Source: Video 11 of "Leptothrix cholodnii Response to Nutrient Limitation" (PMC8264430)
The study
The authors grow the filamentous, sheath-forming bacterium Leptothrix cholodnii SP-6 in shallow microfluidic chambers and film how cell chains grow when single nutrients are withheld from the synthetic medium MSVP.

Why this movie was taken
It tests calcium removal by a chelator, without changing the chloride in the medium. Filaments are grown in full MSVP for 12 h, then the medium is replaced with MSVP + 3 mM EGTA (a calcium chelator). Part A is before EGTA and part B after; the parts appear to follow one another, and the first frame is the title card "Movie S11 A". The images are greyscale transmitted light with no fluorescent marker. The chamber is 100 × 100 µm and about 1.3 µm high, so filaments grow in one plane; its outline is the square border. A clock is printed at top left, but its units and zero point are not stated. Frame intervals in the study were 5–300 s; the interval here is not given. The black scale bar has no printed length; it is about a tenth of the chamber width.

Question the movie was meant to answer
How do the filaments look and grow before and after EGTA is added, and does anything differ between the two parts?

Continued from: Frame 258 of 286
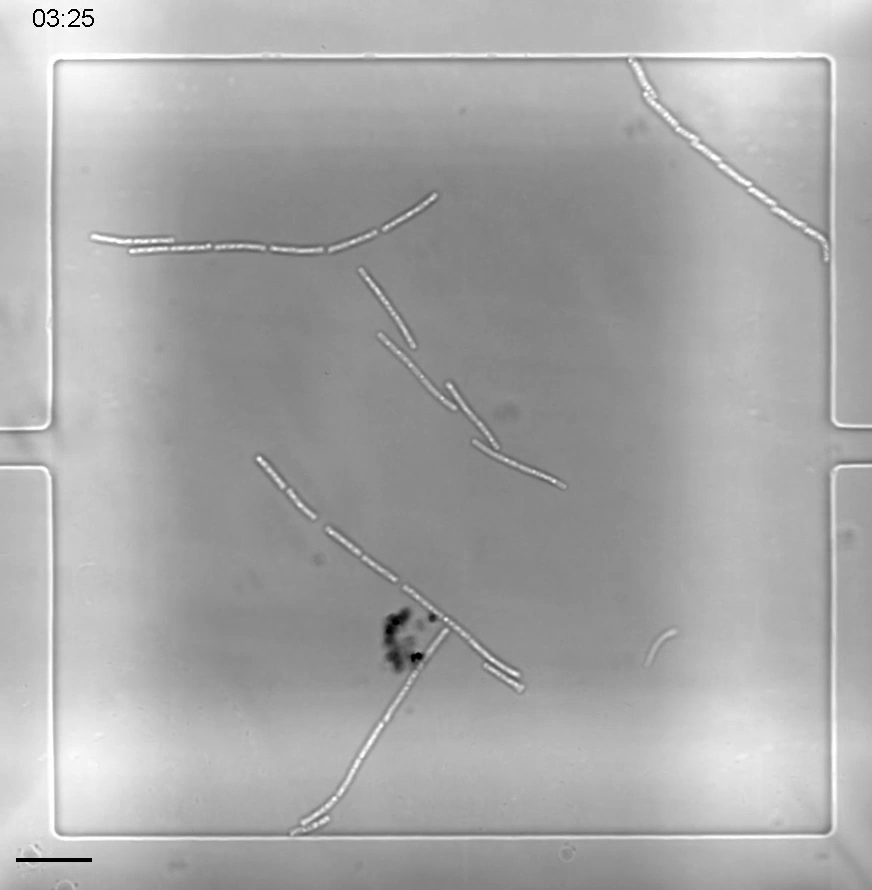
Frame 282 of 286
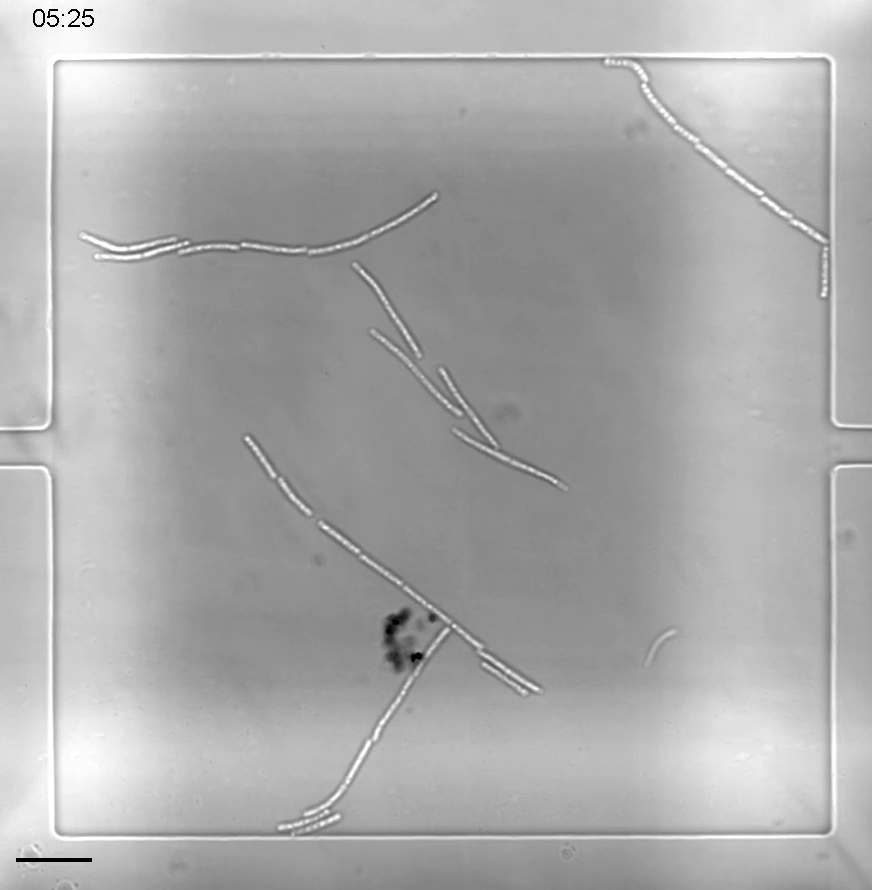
The *L. cholodnii* cells keep elongating through more than 5 h in EGTA, and their growth keeps breaking the chains into side-by-side segments. The central segments each gain roughly 15–26% in 2 h (doubling in about 6–10 h), similar to earlier in part B, while their joint span grows only about 3%.

New slips appear one after another. A second end segment shears off the lowest chain around 03:50, leaving two pieces packed beside its tip, and a mid-chain step is clear by about 04:10. The topmost and upper of the two lower chains gain new overlaps near their advancing ends, while older gaps in both close or narrow. The wall-touching chain folds its end segments along both walls.

The central segments, free to slide past each other, show no further breaks. Compression probably determines where junctions fail, and calcium loss how easily; septation cannot be followed. Part A's chains stayed joined for a comparable time, although they were shorter for most of it.

No cell visibly bursts. However, the outermost 2 µm or so of the central chain's outer end segment gradually turns pale while keeping its outline, as if that terminal cell had lost dense contents. It may be dying or inactive, so cell failure is rare here rather than absent. The pale chain is unchanged.

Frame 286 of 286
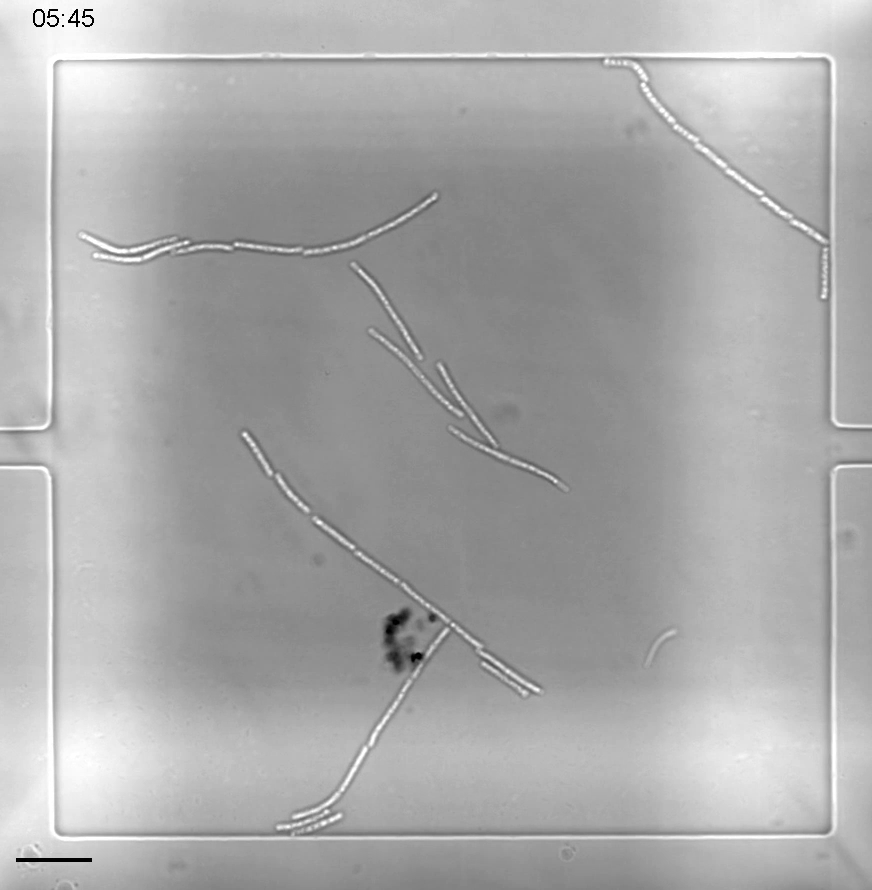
The *L. cholodnii* cells are still elongating after 5 h 45 min in EGTA, and nothing holds their weakened junctions against that growth. In 20 min the lowest chain pushes its tip about 1.5 µm past the two pieces beside it, and the topmost chain's main part slides about 1 µm past its end segments. The detached pieces barely move. In the upper of the two lower chains, growth from behind gradually narrows a gap while also advancing the outer end, so contact need not be complete for movement to pass on; residual sheath may link them. Central segments gain roughly 3%, consistent with doubling in 6–10 h. No new break or lysis appears.

Across the movie, part A's chains lengthened unbroken, whereas part B's grew more slowly and sheared into overlapping segments. Calcium probably supports cell-cell or sheath cohesion more than immediate growth. The slowing began before EGTA, and without an untreated parallel chamber, greater chain length and medium exchange remain possible contributors.

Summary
*Leptothrix cholodnii* cells grow throughout their chains, each elongating and pushing its neighbours along. In full MSVP (part A, 00:00–05:05, read as h:min), five chains lengthened without visibly separating. The topmost grew from about 7.5 µm to 34 µm. Doubling slowed from about 2–3.5 h to 4.5–6 h before any EGTA. Adhesion and crowding altered movement: a chain end blocked by a neighbour's flank stopped advancing, one held end broke free at about 03:00, and another chain came to span two walls.

Part B opens with the same chains already segmented by gaps, the central chain offset into four pieces and one step in the wall-touching chain. With EGTA, cells kept elongating, but growth increasingly drove segments past one another. More offsets appeared at 00:15–00:40, the topmost chain sheared by 01:30, and further slips followed around 03:50–04:35. In the topmost chain, growth first refilled gaps and then, once segments touched at about 02:45, drove sliding again. Central segments doubled in about 6–10 h. No cell visibly burst, although one terminal cell turned pale. Probably calcium supports cohesion between cells, through the sheath or the cell poles.

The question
The movie answers this partly. Before EGTA, filaments are continuous, smoothly curved apart from slight kinks, and lengthening (frames 78–139; frame 106 is typical). After EGTA, the same filaments are segmented, offset and overlapping, and they elongate more slowly without arrest (frames 217–286; compare 246 with 286). The difference in cohesion is clear; the difference in growth rate is less so, because slowing began in part A. Within this movie the cause is not settled: EGTA's arrival was not filmed, some offsets exist at part B's 00:00, and no parallel chamber without EGTA is shown.

The study's companion movies strengthen the calcium reading. In full MSVP (Movie 1), chains reach roughly 70 µm and bend sharply on collision without breaking, so length and collision alone do not cause slipping. In medium lacking calcium (Movie 10), gaps and overlapping slips develop in shorter chains, without a chelator. Without magnesium (Movie 9), chains stop lengthening, unlike here, so magnesium loss is an unlikely explanation. A review by the same group also reports that calcium removal fragments filaments (PMC12834610). The sheath is not resolved, so its loss cannot be judged.

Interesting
The pale, non-growing chain shifted by roughly 13 µm and bent between part A and part B, after shrinking by about a tenth and slowly turning in part A. The growing chains stayed near their places, so they may be better attached, and medium exchange may have exerted force that helped offset the central chain. The shift is certain, its cause is not. A mock exchange without EGTA, filmed throughout, would test this.

Central segments grew from about 7–10 µm to roughly 13–17 µm without visibly separating further. EGTA may delay division, or septa may simply be unresolved or not pulled open. Confidence is low. A membrane dye or labelled FtsZ would show septation.

Detached segments stay beside their neighbours, yet one slid 0.7–0.9 µm along its axis around 02:15–02:20, stopping as it met the next. Residual sheath could guide them, although surface adhesion and confinement might suffice. Confidence is low to moderate. Sheath staining, a sheathless mutant and calcium restoration would separate these explanations.

